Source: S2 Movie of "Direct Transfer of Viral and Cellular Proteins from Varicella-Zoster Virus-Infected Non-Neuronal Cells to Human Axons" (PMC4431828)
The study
The authors grow neurons derived from human embryonic stem cells with non-neuronal cells infected with fluorescent VZV, and use live imaging, immunostaining and photobleaching to study how infected cells and neurons interact.

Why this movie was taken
It follows a mixed culture live in a glass-bottom dish. ARPE cells (human ARPE19 line) infected with VZV-66RFP are red: the virus makes its ORF66 protein fused to RFP. MeWo human melanoma cells, uninfected when added, constitutively express GFP and are green. Both were mixed and plated on differentiated neurons, which carry no fluorescent label and are described as small phase-bright cells with long processes. Signal from both colours in one place looks yellow to orange. Single panel, fluorescence over transmitted light; one image every 30 min. The printed clock runs from 5 h to 82 h (the caption says imaging began 5 h after plating and lasted 72 h). Scale bar 25 µm.

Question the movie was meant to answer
How do the infected cells, the uninfected cells and the neurons behave towards one another over time, and do they stay separate or fuse?

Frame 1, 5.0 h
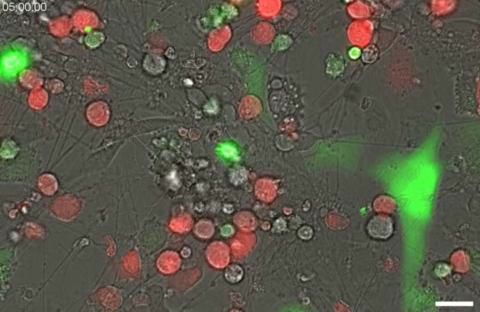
Three human cell types share this dish: ARPE cells carrying varicella-zoster virus, uninfected GFP-expressing MeWo cells, and unlabelled neurons whose processes form the network beneath them. The ORF66-RFP signal reports viral protein production, while GFP marks MeWo cytoplasm. VZV is strongly cell-associated in culture and spreads mainly by contact. In skin and melanoma cells, its glycoproteins gB and gH/gL also reach the cell surface and can fuse infected cells with their neighbours. The experiment asks whether that happens here and whether neurons take part. RFP appearing in a GFP cell could mean new infection or fusion; full sharing of both labels across a common, enlarging cytoplasm would favour fusion.

At 5 h the populations are still mostly separate. Most infected cells remain round and about 15 µm across, as expected of recently plated cells not yet fully attached, though a few dimmer ones look flatter. One MeWo cell has already spread into a long, branched shape; others are round, and some dim, granular ones are probably unhealthy. Thin neurites run beneath and between the cells, several converging near one infected cell. Many infected cells touch each other or MeWo cells, so contact exists, but the rare places where both labels coincide could simply be stacked cells.

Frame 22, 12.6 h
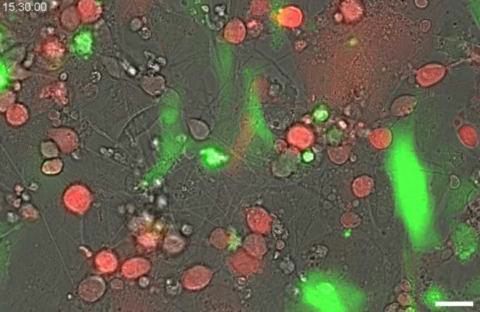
By the printed clock (15.5 h), the MeWo cells are attaching and crawling, while most infected ARPE cells remain round. The large branched MeWo cell has withdrawn its side arm and become a spindle, and another has stretched out from a rounded, granular form. This is normal actin- and adhesion-driven motility, so these cells still look healthy.

One encounter shows why overlap alone is weak evidence. An infected cell looked doubly labelled while lying against the branched MeWo cell, yet it was RFP-only again once the MeWo cell moved off, so the two had been stacked, not fused.

Two infected areas have changed more. One round infected cell has apparently flattened into a thin strip beside a MeWo cell, widening their contact. Elsewhere a faint, granular RFP sheet has spread to about 80 µm. It could be one very flat ARPE cell or an early syncytium of infected cells, but it has no widespread GFP, so MeWo fusion is not shown. The neurites persist, without clear RFP.

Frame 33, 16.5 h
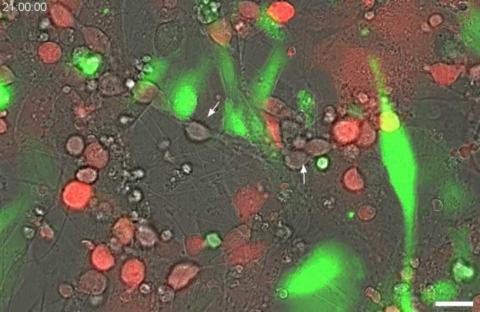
Between 15.5 and 21 h on the printed clock, the MeWo cells keep migrating among infected cells, and contact increases without convincing fusion. The large MeWo cell narrows into a long spindle and sends a thin leading process toward and across the RFP sheet. A round infected cell beside it now looks doubly labelled, but keeps a sharp outline for hours with no clear RFP spread into the MeWo cell, so stacking still fits best. Faint RFP could be hidden by such bright GFP.

The infected strip also separates again from its overlapping MeWo neighbour, shortening into a compact RFP-only wedge. The RFP sheet persists without widespread GFP.

The authors' arrows now mark two small GFP-negative cells, probably neuronal cell bodies. One becomes more spindle-shaped along a process running toward the other, while MeWo cells gather beside this tract. This brings MeWo cells, infected cells and probable neurons close together, as contact-dependent spread would require, but neither marked cell is yet clearly labelled.

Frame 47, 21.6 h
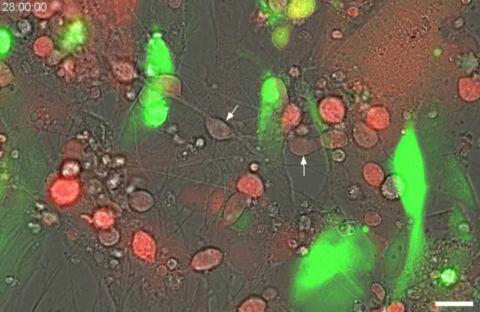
The RFP sheet now gives the first good evidence of fusion. Between 25 and 25.5 h on the printed clock it gains GFP across most of its visible area within one interval, while its RFP drops by about a seventh, and it keeps both labels through 28 h. A cell crawling on top would add a local patch, and new infection would add RFP to a MeWo cell; sheet-wide GFP with diluted RFP fits a MeWo cell emptying its cytoplasm into the sheet, probably through viral gB and gH/gL. The likeliest donor is the bright MeWo cell against the sheet's outer margin: it is there at 25 h, gone at 25.5 h, and diffuse double label reaches its place. It was also drifting out of view, so this stays an inference.

The large spindle is not the donor: it withdraws its process from the sheet and stays brightly GFP-positive. Its doubly labelled neighbour separates as an RFP-only cell, confirming stacking. Doubly labelled round cells at the upper edge remain ambiguous.

The marked probable neurons keep their borders and gain no GFP, but both are slowly becoming RFP-positive. The lower one, near infected cells, now reads about three times its surroundings and the upper one about twice. That suggests viral protein is being made in them, or reaching them from infected partners, before any cytoplasmic mixing with MeWo cells.

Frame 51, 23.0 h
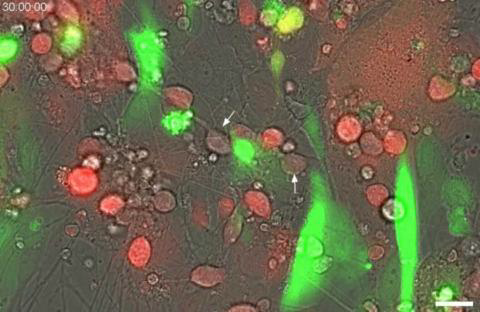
Between 28 and 30 h the MeWo cells crowd in on the marked probable neurons without visibly fusing with them. The broad MeWo cell polarises, concentrating its cytoplasm along one side and sending a tapered front along a neurite tract toward the lower neuron. Another MeWo cell rounds up, then moves between the two neurons and spreads a thin, dim lamella against the lower one. Both neurons look more compact, perhaps from lost tension on their processes, but neither gains clear GFP.

Contact still does not guarantee mixing: the long MeWo spindle touches a round infected cell, producing a double-labelled rim at 29.5 h that largely disappears by 30 h. Elsewhere, a MeWo lobe separates as a blebbing rounded cell, possibly stressed or dying, and uncovers an RFP-only neighbour.

One small cell near the upper edge keeps both labels while changing shape and growing a long process. This makes stacking less likely there and suggests one infected or fused cell. The syncytial sheet persists without another sudden GFP gain.

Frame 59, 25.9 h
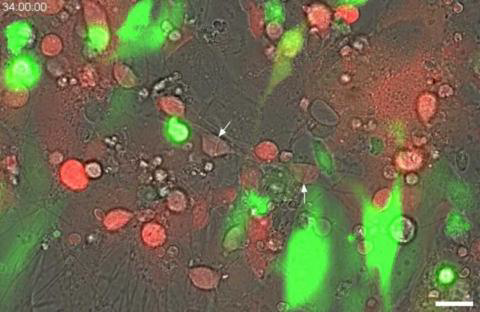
From 30 to 34 h on the printed clock, MeWo cells mostly remodel and move rather than fuse, though two double-labelled cells may have joined. The small process-bearing cell near the upper edge shifts toward a larger double-labelled neighbour until they form one elongated body sharing both labels. That fits fusion, but the narrow junction could be tight contact.

The right-hand MeWo spindle first pushes its tip over an infected cell, whose round outline is lost by 32 h. It then broadens, spreading a front against other infected cells, yet shows no clear RFP, so uptake is unproven. The syncytial sheet becomes patchier and less evenly double-labelled, perhaps as its cytoplasm thins or retracts.

The MeWo cell between the marked neurons withdraws, leaving a granular GFP-dim area beside the lower one. That neuron's faintly green edge probably reflects overlap. Both neurons lengthen or become angular, so their earlier compaction was transient, and both stay clearly RFP-positive, at about three times their surroundings. The upper one, whose RFP rises further, gains no GFP, which fits infection or transfer from an infected cell rather than fusion with a MeWo cell. The blebbing MeWo cell smooths into a sphere and retains GFP, weakening my suggestion that it was dying.

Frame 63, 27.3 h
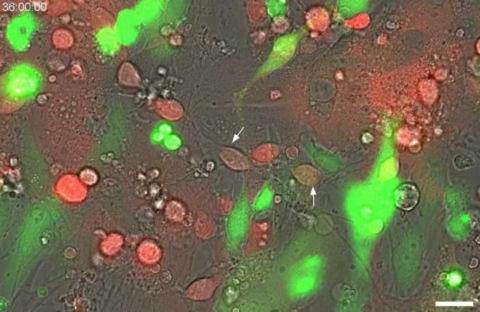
Between 34 and 36 h on the printed clock, the RFP-positive lower marked neuron becomes double-labelled, which may be mixing or may be overlap. Its GFP roughly triples from its 33 h level and looks even across the cell body from 35 h, while nearby MeWo cells stay distinct. Cytoplasm shared through fusion would do this; but the neuron keeps a sharp outline and full RFP, and it lies on the edge of the dim granular GFP-positive cell, so thin GFP cytoplasm above or below it would look the same. The upper neuron becomes spindle-shaped against an infected cell, RFP-positive but without clear GFP.

The broad MeWo cell dims abruptly between 34.5 and 35 h, leaving one bright patch in a wide, faint sheet. Dilution into a fused partner is likely, though flattening or leakage could contribute. The right-hand MeWo cell sends a process to the syncytial sheet; the infected cell along it looks double-labelled but keeps its outline, so stacking remains possible.

The MeWo cell that had rounded up buds at 34.5 h and is two near-equal spheres by 35 h, with a smaller third body by 36 h. Rounding followed by an even split suggests mitosis and cytokinesis; the extra body and earlier blebbing suggest an abnormal division or apoptotic fragmentation. Both large spheres stay GFP-bright, so their membranes still hold. The joined double-labelled pair is now one smooth spindle, strengthening fusion there.

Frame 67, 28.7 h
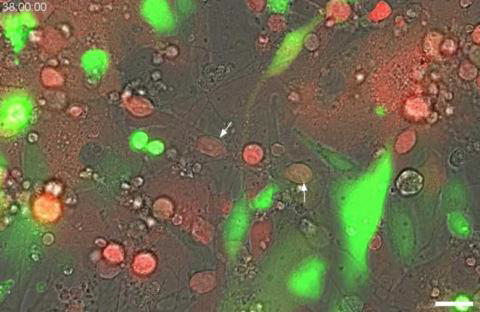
Between 37 and 37.5 h on the printed clock, a second infected sheet fuses with GFP-bearing cytoplasm. The broad, granular RFP area on the left becomes double-labelled almost throughout within one interval and stays so at 38 h. A triangular infected cell at its border, pressed against a rounded MeWo cell, gains GFP in the same interval and loses its outline by 38 h, so it probably joins the sheet. The touching MeWo cell stays bright, and the dim MeWo cells flanking the sheet keep clear borders; a flatter MeWo cell nearby, whose spread GFP area shrinks at about that time, is a possible donor. A bright round infected cell below also turns double-labelled, more gradually, but overlap remains possible.

The right-hand MeWo cell retracts, shedding a GFP fragment; its overlapping infected neighbour is RFP-only, confirming stacking. The lower neuron remains double-labelled; the upper lacks clear GFP. The broad MeWo cell's bright patch persists with sharper edges, weakening my dilution reading: it may be a separate cell.

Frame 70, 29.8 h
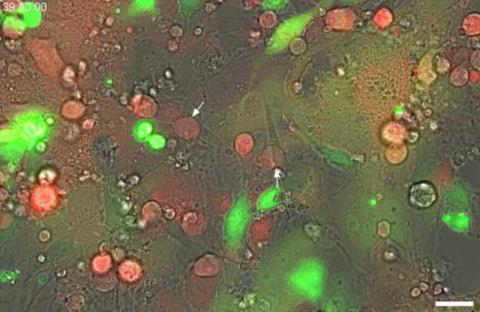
Between 38 and 39.5 h on the printed clock, the large right-hand MeWo cell fuses with the syncytial sheet, the clearest fusion so far because donor and recipient are both visible. The MeWo cell narrows and extends a process onto the sheet. By 39 h the sheet gains GFP while the cell body is still bright, so cytoplasm probably passes first through a narrow bridge. Within another 30 min the body loses its bright signal and outline, leaving diffuse double label continuous with the sheet. Its dim oval MeWo neighbour brightens at 39 h, then loses its border, so it probably joined too.

On the left, a flat MeWo cell likewise becomes a faint double-labelled area, while the bright round infected cell beside it reverts to RFP-only, which fits overlap. The rounded MeWo cell at the left sheet's border fades by 39 h, through fusion or lysis.

The lower marked neuron loses much of its GFP as it moves away, leaving a faint double-labelled patch where it had been, while its RFP is undiminished. So its GFP most likely came from cytoplasm it overlay. Both marked neurons are now clearly RFP-positive, as expected of infected cells that have not yet mixed with MeWo cytoplasm.

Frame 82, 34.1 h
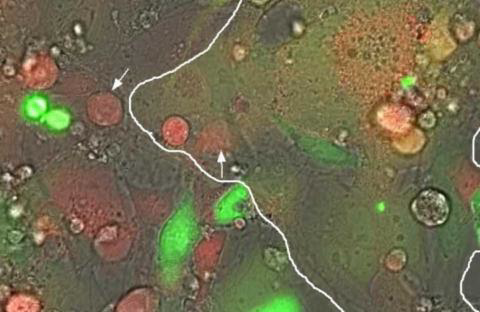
By 40 h on the printed clock, half an hour later, the lower marked neuron probably begins to merge with the syncytium. It loses the sharp, angular border it had at 39.5 h and becomes a diffuse RFP-positive patch grading into the surrounding double-labelled cytoplasm. Opening of its membrane into the syncytium would explain this, but flattening or a focus change could too. The current frame enlarges this same moment, so no further biological time has passed. Its earlier GFP was best read as overlap; this loss of border is better evidence for fusion.

The authors' outline encloses this neuron within a territory about 200 µm across that reaches the field edge. Not every enclosed cell has mixed: a round infected cell and a dim MeWo spindle keep distinct borders, so they may lie above or below. The upper neuron stays outside, round, clearly bounded and RFP-positive.

On the left, a flat elongated infected cell and its rounded double-labelled neighbour still keep their outlines against the second syncytial sheet, although the rounded one has become irregular.

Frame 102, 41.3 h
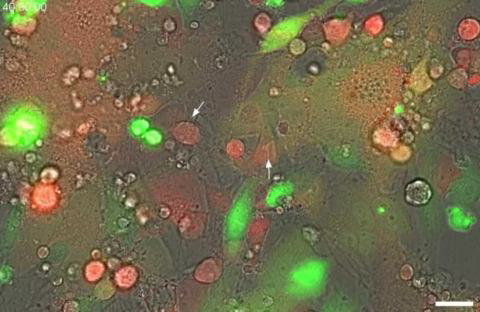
The right-hand syncytium takes in no clear new cell in the half hour from 40 to 40.5 h on the printed clock, but the left sheet probably does. The flat elongated infected cell lying against that sheet loses its whole outline within one interval, leaving smooth double-labelled cytoplasm in its place, which fits fusion. The rounded double-labelled cell beside it and an infected cell near the paired round MeWo cells instead break into bright granules and fragments, which fits lysis. Cells carrying the virus therefore meet two fates side by side: absorption or death.

The dim MeWo spindle inside the outlined territory pulls in its long tapered end and shortens to an oval with granular debris lying over it. It stays GFP-positive with little RFP, so retraction explains the change and fusion is not shown.

The lower neuron remains a locally RFP-rich patch, now crossed by straight streaks and a partly angular edge. Its signal has not evened out with the surrounding cytoplasm, so my fusion reading stays provisional: it may be joined by a narrow opening, or merely flattened against the sheet.

The upper neuron changes from round to a pointed oval but keeps its border and RFP and gains no clear GFP. The round infected cell between them also stays intact, showing again that contact alone does not ensure fusion.

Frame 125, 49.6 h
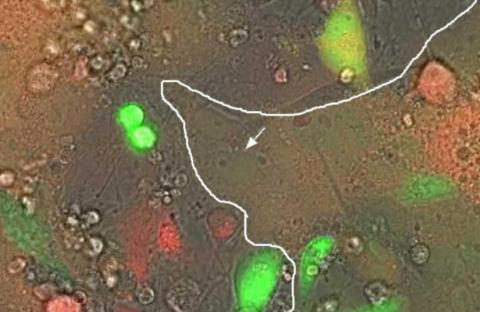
Both marked neurons now appear to have merged with the syncytium between 40.5 and 46.5 h on the printed clock; the current frame enlarges 46.5 h. The round infected cell between them goes early, losing its outline by 42.5 h and becoming a diffuse disc beside the lower neuron. The neuron's RFP patch then fades into the surrounding double label by 44.5–46 h, which strengthens my provisional fusion reading.

The upper neuron gives the clearest case. It stays bounded and RFP-only through 44 h; by 44.5 h its GFP has doubled within one interval while its RFP is unchanged. Its RFP then drops to less than half by 45.5 h as its outline blurs, and by 46 h only thin double-labelled cytoplasm remains. GFP entering first and RFP leaving next is what an opening into GFP-bearing cytoplasm would do, probably through viral fusion proteins; lysis would lose label without gaining GFP. A faint cell beside it had taken on both labels slightly earlier, so it may have been the link.

Fusion remains selective: an oval MeWo cell inside the outline keeps its border. The double-labelled spindle near the upper edge, the product of the earlier joined pair, broadens but also stays distinct; its RFP share rises only slightly.

The RFP-rich centre develops larger round holes, probably swelling vacuoles.

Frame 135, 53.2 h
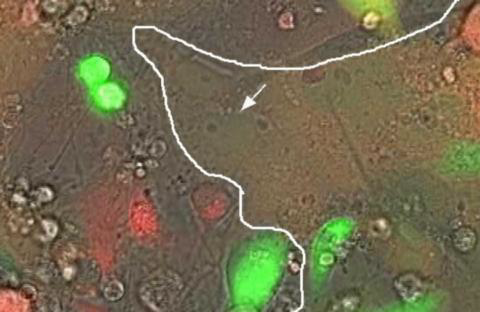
No further biological time has passed: the authors are still enlarging 46.5 h on the printed clock, and every cell keeps the same shape and neighbours. This view therefore cannot show whether fusion is continuing.

It does support loss of the marked neuron as a separate cell. The arrowed site holds only thin, double-labelled cytoplasm with a few small round bodies, possibly vacuoles or nuclei, and neither a cell border nor a collapsed cell.

This cytoplasm is slightly GFP-richer at the arrow and grades into granular, RFP-richer cytoplasm toward the syncytium's centre. Mixing is probably incomplete, or some ORF66-RFP is held on structures while soluble GFP diffuses. Thin neurite-like processes persist outside the outline, and the bright MeWo cells and RFP-only cells along its edge stay distinct, so fusion remains selective.

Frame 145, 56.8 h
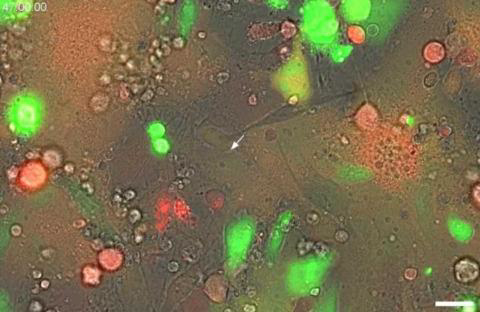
Movement has resumed, but by the printed clock only half an hour has passed (46.5 to 47 h), and the syncytium takes in no further cell that I can identify. Both marked neurons remain absent as bounded cells, and the arrowed site is still thin, double-labelled cytoplasm. A faint elongated outline beside it could be a fold, a thin process or another flat cell, so it does not by itself restore a separate neuron.

The cells that have not fused keep remodelling. The flat RFP-only cell outside the syncytium pulls its fan-shaped sheet into a compact, brighter strip, which fits retraction concentrating its contents. The neighbouring MeWo cells narrow but stay strongly GFP-positive, and the paired round MeWo cells and the oval one within the syncytium keep their borders. The double-labelled cell near the upper edge also remains separate, tapering toward the syncytium's edge. It has carried both labels for many hours without joining, so a cell can be infected or already fused with a partner and still stay out of the syncytium.

The RFP-rich centre stays vacuolated without collapsing.

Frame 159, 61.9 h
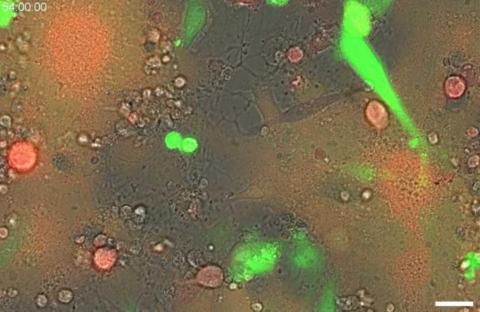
The syncytium keeps taking in cells between 47 and 54 h on the printed clock. The double-labelled cell near the upper edge becomes steadily richer in RFP and keeps its border at 49 h, but by 49.5 h only a faint patch remains, then nothing. So abrupt a loss, without fragments, suggests it fused at last. A small round infected cell gains GFP by 48 h as the narrow MeWo spindle near it dims, then flattens and fades, which suggests both joined.

The compact RFP-only cell instead breaks into beads by 48 h and is almost gone by 49.5 h, fitting death. The syncytium's large vacuoles shrink or close, leaving a finely granular RFP-rich centre that later extends toward a second RFP-rich patch.

A bright MeWo cell elongates from above and lays its tip over this centre, but its body stays bright, so fusion is unproven. Fluorescence thins near the marked site, exposing a web of thin strands. An unlabelled, bipolar, neuron-like cell persists alongside, so some cells still escape fusion.

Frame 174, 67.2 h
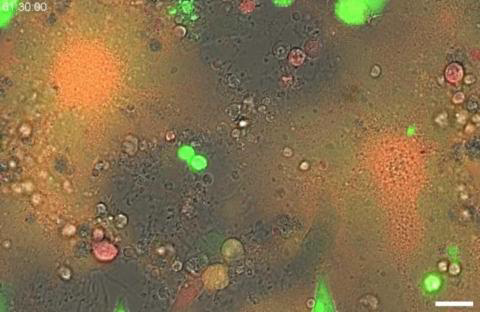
The syncytium now takes in the long MeWo cell whose fusion I called unproven. At 55 h on the printed clock this cell is broader and still bright; by 55.5 h it has drained to a faint outline, and by 56 h only diffuse double-labelled cytoplasm and a GFP bead remain. The round infected cell beside it gains GFP by 55 h and loses its border by 55.5 h, so the two probably emptied together. The bipolar neuron-like cell holds out for another interval or so and vanishes between 56 and 56.5 h; with no label to trace, fusion is likely but death or detachment possible.

The bright infected cell on the left turns double-labelled by 57.5 h and disappears by 58 h as nearby cytoplasm becomes RFP-richer; gaining GFP just before losing its border points to fusion. The broad lower MeWo cell stays bright until 60.5 h and is gone by 61 h. Its two rounded neighbours were already double-labelled while it was bright, so they need not have received its contents, and fusion with the surrounding sheet or lysis could explain its loss. An upper MeWo cell breaks into beads, fitting death.

The RFP-rich centres consolidate: the left brightens, and the right joins its lower patch. Clustered nuclei and retained ORF66-RFP are plausible causes. The paired round MeWo cells remain separate.

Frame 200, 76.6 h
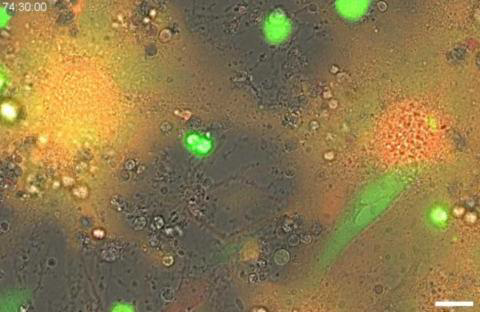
The syncytium now reorganises more than it grows. Between 61.5 and 68 h on the printed clock, its right RFP-rich centre draws in its tail and becomes round, and by 72.5–74.5 h it is coarsely vacuolated. Nuclei and retained ORF66-RFP gathering centrally would explain the rounding; the vacuoles probably reflect late infection or stress. The left centre broadens and gains GFP gradually, by about 40% over these 13 h and fastest after 72 h, as double-labelled material appears at its outer side, so slow mixing from newly fused cells, or thickening of the cytoplasm there, is plausible. Its RFP is near the display's ceiling, so the shift toward GFP does not mean that RFP stopped accumulating.

The lower MeWo spindle migrates toward the right centre, broadening and dimming by 70 h. Its tip reaches the centre by 72.5 h, yet its border persists without clear RFP, so flattening explains the dimming and fusion remains unproven.

The round infected cell on the lower left becomes spiky by 68 h, then leaves only an unlabelled granular remnant by 71 h, fitting death and lysis. The paired MeWo cells pack together but stay GFP-only. Dark territories with thin strands and debris remain outside the syncytium.

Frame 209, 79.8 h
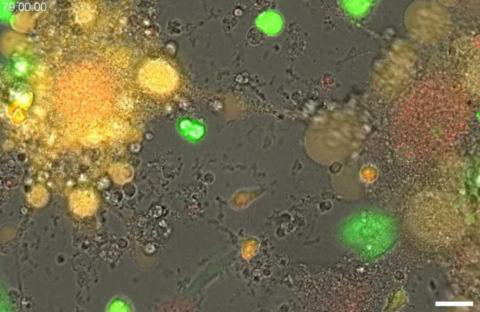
The syncytium contracts, then ruptures. Through 75 h on the printed clock it barely changes; at 76 h its cytoplasm becomes patchy and granular, and by 77 h it has pulled back into brighter, double-labelled masses with sharp concave edges. A bridge joins the left and right centres, supporting one shared cytoplasm, while thin cords, either retraction fibres or tracts along neurites, still anchor it. Cortical tension overcoming weakened adhesion probably drives this.

Between 78 and 79 h the bridge breaks down to a beaded strand and large, balloon-like blebs swell from both masses, fitting membrane failure and lysis. The right mass loses most label but keeps an RFP-rich granular core, as if soluble GFP leaked while ORF66-RFP stayed bound to nuclei or other structures. The left keeps both labels, so it is less depleted.

The lower MeWo spindle shortens and rounds but stays GFP-bright through the collapse, so it had not fused. The paired MeWo cells and two small double-labelled cells also survive as separate bodies.

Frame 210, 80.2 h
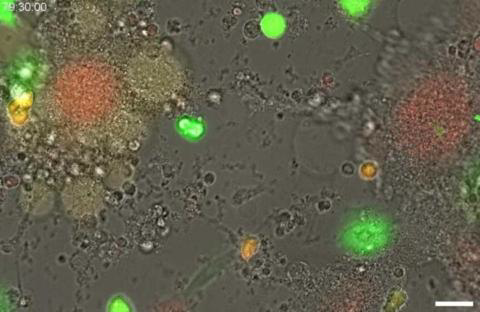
The left half of the syncytium now lyses as the right half did, about half an hour later. Between 79 and 79.5 h on the printed clock its cytoplasm and blebs lose nearly all GFP and most RFP together, as expected if one continuous compartment leaks through failed membrane. The blebs swell as they empty, the largest from about 27 to 40 µm, fitting water entry through a leaky membrane. An RFP-rich core about 43 µm across remains, comparable with the right one at about 50 µm. This core keeps roughly half its RFP but loses about two-thirds of its GFP in the same interval, strengthening my reading that soluble GFP escapes while some ORF66-RFP stays bound, probably in or around clustered nuclei. The right blebs are now almost unlabelled, and the bridge is reduced to debris.

One of the two small double-labelled cells I listed as survivors becomes an unlabelled granular ghost, so it has lysed too. The other, with the double-labelled cells beside the left mass, keeps its label. The unfused MeWo cells stay GFP-bright, so this is not general bleaching.

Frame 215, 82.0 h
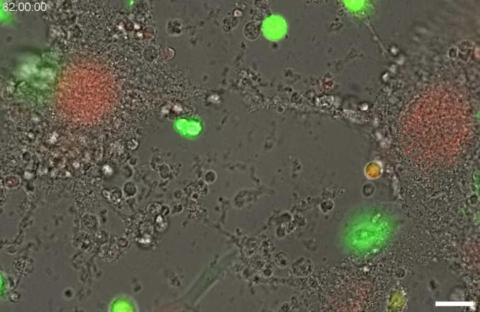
The syncytium finishes lysing, and some smaller double-labelled cells follow it. By 80 h on the printed clock, the left mass has lost its remaining diffuse double label and its balloon-like blebs, which probably burst. The large unlabelled bleb on the right fades by about 81.5 h. Granular debris remains around two RFP-rich cores, about 42 µm (left) and 49 µm (right) across, that hold their signal almost unchanged from 80 to 82 h while GFP in them has fallen to near background. That supports my retention reading: ORF66-RFP probably stays bound to clustered nuclei or other insoluble material. GFP at the left core's edge is probably overlap from the neighbouring cell.

The double-labelled cells beside the left mass vanish by 81 h. A small one near the lower strands turns granular at 81 h and is gone by 81.5 h, so their survival was only delayed lysis. One round double-labelled cell persists on the right.

Several MeWo cells remain bright and separate: fusion was extensive and apparently included the marked neurons, but not universal.

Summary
VZV turned separate cells into shared cytoplasm. At 5 h on the printed clock, infected ARPE cells, MeWo cells and unlabelled neurons were mostly distinct. MeWo cells then attached and crawled over infected cells, and much early double label proved to be stacking. From 25–25.5 h, infected sheets gained GFP across their width, usually within an interval or two of 30 min, as MeWo cells apparently emptied into them. The clearest case came at 38–39.5 h, with donor and recipient both visible. The two marked neurons became gradually RFP-positive from about 20 h, without lasting GFP, then lost their borders into the syncytium between 40 and 46.5 h. More cells joined until about 61 h. In other work VZV fuses cells through gB and gH/gL, in skin and in sensory ganglia (PMC4038623); the movie does not test the machinery. RFP-rich centres consolidated, probably around gathered nuclei. The syncytium contracted at 76–77 h, blebbed, and lysed by about 79–80 h, leaving debris and RFP-rich cores. Several MeWo cells stayed separate.

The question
The movie answers the question partly. Infected and MeWo cells clearly do not stay separate: the sheet-wide label at 25–25.5 and 37–37.5 h, and the donor draining at 38–39.5 h, show fusion well. Contact alone was not enough, as bright, GFP-only MeWo cells remained at 54 and 82 h. The neurons probably fuse too, in two steps. First their RFP rose slowly, to about four times local background by 39 h in the upper one, so viral protein was made in them or reached them from infected cells. Then the upper neuron's GFP doubled between 44 and 44.5 h and its RFP fell to less than half by 45.5 h, as expected when cytoplasm is exchanged through an opening. The lower one blurred from 40 h and was gone by 46 h. Because neurons are unlabelled, their identity rests on shape and the authors' arrows, and flattening or being covered cannot be fully excluded.

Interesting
1. The cores, about 42 and 49 µm across, kept much of their RFP through lysis while GFP fell to near background (79–82 h). ORF66-RFP may be bound to clustered nuclei or insoluble viral material. I am confident of the retention, not of the site. Nuclear staining, photobleaching and detergent extraction would test it.

2. The marked neurons' RFP rose over about 20 h, far slower than the half-hour GFP gain at fusion. Viral protein synthesis in an infected neuron would explain the slow rise; a narrow bridge from an infected cell could too. In the authors' other movie, axons fill with GFP within hours of infected MeWo cells being added, so rapid transfer does occur. Blocking viral or host protein synthesis, or photobleaching the neuron and watching recovery, would separate these.

3. Some MeWo cells remained RFP-free beside the syncytium for over a day. The paired round ones came from one cell that rounded up and split near 35 h, and they never spread again, so arrest after division or dying slowly may have denied them the close contact fusion needs. Others may lack a receptor or be in an antiviral state. I am confident they stayed separate, unsure why. Interferon blockade, viability dyes and confocal imaging of contacts would help.

4. The syncytium's two connected halves contracted together and lysed about half an hour apart. A shared cytoplasm might spread calcium overload or energy failure, so that one rupture triggers the next. Timing is clear, mechanism speculative. Calcium and membrane-permeability dyes and laser-cutting the bridge would test it; imaging stress also needs an uninfected control.

